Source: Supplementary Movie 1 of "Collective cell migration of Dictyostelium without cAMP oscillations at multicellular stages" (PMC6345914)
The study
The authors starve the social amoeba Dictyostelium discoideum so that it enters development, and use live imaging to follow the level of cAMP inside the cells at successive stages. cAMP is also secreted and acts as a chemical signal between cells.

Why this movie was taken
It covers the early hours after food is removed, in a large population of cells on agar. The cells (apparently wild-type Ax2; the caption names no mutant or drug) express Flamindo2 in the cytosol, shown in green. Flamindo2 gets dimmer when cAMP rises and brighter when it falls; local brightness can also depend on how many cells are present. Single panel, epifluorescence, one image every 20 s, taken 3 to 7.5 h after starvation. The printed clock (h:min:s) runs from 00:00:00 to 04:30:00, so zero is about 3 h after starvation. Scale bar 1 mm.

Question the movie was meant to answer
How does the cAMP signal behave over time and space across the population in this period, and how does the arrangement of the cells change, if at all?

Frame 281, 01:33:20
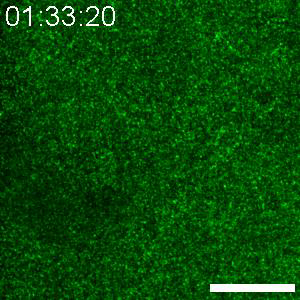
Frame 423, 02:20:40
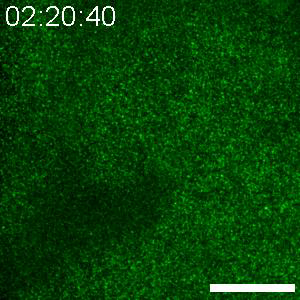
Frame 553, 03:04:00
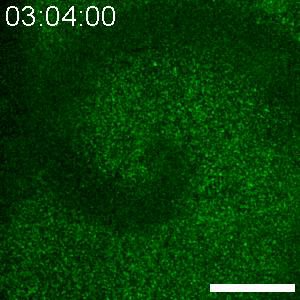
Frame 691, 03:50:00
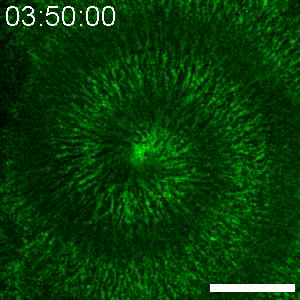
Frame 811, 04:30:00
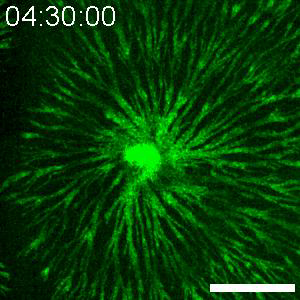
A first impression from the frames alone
The innermost turn of the spiral becomes irregular as the mass compacts, possibly the first sign of the regular rotation failing. The notes report that cells on one flank miss a clear dimming near 04:21 and that the flank dims over the last 80 s too fast for cells to have left. At frame 811 a diffuse, dimmer zone lies between the mass and the streams on one side, while streams elsewhere stay sharply outlined. The kymograph stripes near the centre become slanted and merge in the last 60 to 80 frames. It is known that signalling patterns can change when aggregates become mounds. It is inferred, not shown, that the tip is breaking into more than one arm, meandering in crowded tissue, or beginning to lose oscillation. Saturation in the mass could hide or mimic part of this.

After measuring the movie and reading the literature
A steady signal spiral stumbles as cells pile up
In one aggregate, a rotating cAMP signal that had turned steadily for at least 53 minutes became irregular in the last ten minutes of the movie: one side of the growing cell mass missed a beat, and most, but not all, sides then waited more than five minutes for the next one.

First, the limits. This is one aggregate and a few beats; the core is clipped, the movie ends during the event, and no other movie of the paper can test it.

As Dictyostelium cells starve they relay cAMP from cell to cell, and here the relay becomes one rotating spiral that draws cells into a mass. Rotation is regular from frame 610 to 769: each ring around the mass holds exactly one turn of phase, whatever centre or filter I choose. The turn shortens from about 270 to about 175 s.

Then it falters. Below the mass, 4 of 24 neighbouring directions miss a beat at 320-390 um. The fall there is 12%, against 37-40% for earlier beats, and the brightest pixel is 178 of 255, so clipping is not the reason. The next wait is 320 s or more in 17 of 24 directions closest to the mass and 16 of 24 just outside, longer than any of about 270 earlier intervals in each ring. At frame 801 the single turn of phase is gone in all 27 settings at three radii. Signalling restarts from two places.

Some measurements narrow this. The missed beat is filled in by 410-500 um. Six of 24 inner directions kept ordinary intervals, so the tissue was not wholly silent. Double firing was seen in 7 of 24 directions, but only beside the clipped zone. An apparent earlier loss of winding, at 781-785, depends on the settings and I do not use it. Sharpness near the mass falls late. A compact loose mound in Movie 2 rotates smoothly.

The first reader was therefore right that rotation becomes irregular. The quick dimming of the flank and the hazy zone at the end are the returning pulse, so oscillation is not dying. A settled multi-armed spiral is not shown, and a tip drifting inside the mass is not excluded. That the core can no longer sustain rotation as cells pack in is inference.

The source paper shows only three stills from this movie, and I found no mention of the event. The kind of event is known: spirals disintegrate into multi-armed ones after the centre closes, and complex signalling is frequent at the stream-to-mound transition. One question remains. The former study says the frequency sent to streams is unchanged; whether the long wait seen here near the mass ever reaches distant streams cannot be told, because the movie stops.

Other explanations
(a) One tip still rotating but drifting or tilted in height inside the clipped mass: could give uneven intervals and an apparent loss of winding, and fits the sectors that stay on time; against it, a whole beat is missing in 4 neighbouring unclipped directions and the restart has two fronts. 18%. (b) Switch from spiral to pacemaker waves: near-simultaneous fronts at 789-793 at r=14-20 px; against it, two restart patches and only one wave seen. 10%. (c) Saturation or display: explains lost contrast at r<20 px and could distort the early beats; it cannot explain r=24-32 px with brightest pixel 178. 4%. (d) Defocus or piling up: sharpness falls late, but this predicts drift, not a missing beat. 2%. (e) Coarse sampling: rounds intervals to 40 s; the same sampling is regular before. 1%.

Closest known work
PMC10027319 (eLife 2023; destabilisation section opened), the nearest: single-armed spirals destabilise once the central ring of cells contracts, with out-of-phase patches, then become three-armed. Same: speeding up, then disorder from the centre. Differs: mapped over about an hour inside the aggregate, and the authors state that wave frequency sent to the streams is unchanged; here long waits are seen at about 180-320 um. PMC6478855 (Singer 2019; passages opened; its movies not seen): complex changes in signalling are frequently observed as streaming aggregates become mounds; mutants show several arms and grouped waves. What is left as new is only the beat-by-beat map of one wild-type event at its onset. Siegert and Weijer 1995, cited in both, not opened.

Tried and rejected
Complete five-minute silence around the mass: narrowed, since 6 of 24 inner directions kept normal intervals. Loss of winding at 781-785: dropped as evidence, 0-67% of settings. Time since last dip by fixed threshold: replaced, since it misses shallow and unfinished dips. Kymographs inside r<14 px: clipped. Phase singularity counts near the end (10 positive, 9 negative at frame 811): noise and record edge. Steady two-armed spiral: not shown. Movie 4 rhythm: too coarse. Flicker or dropped frames: not found. Searches for skipped beats or core break-up gave nothing closer.

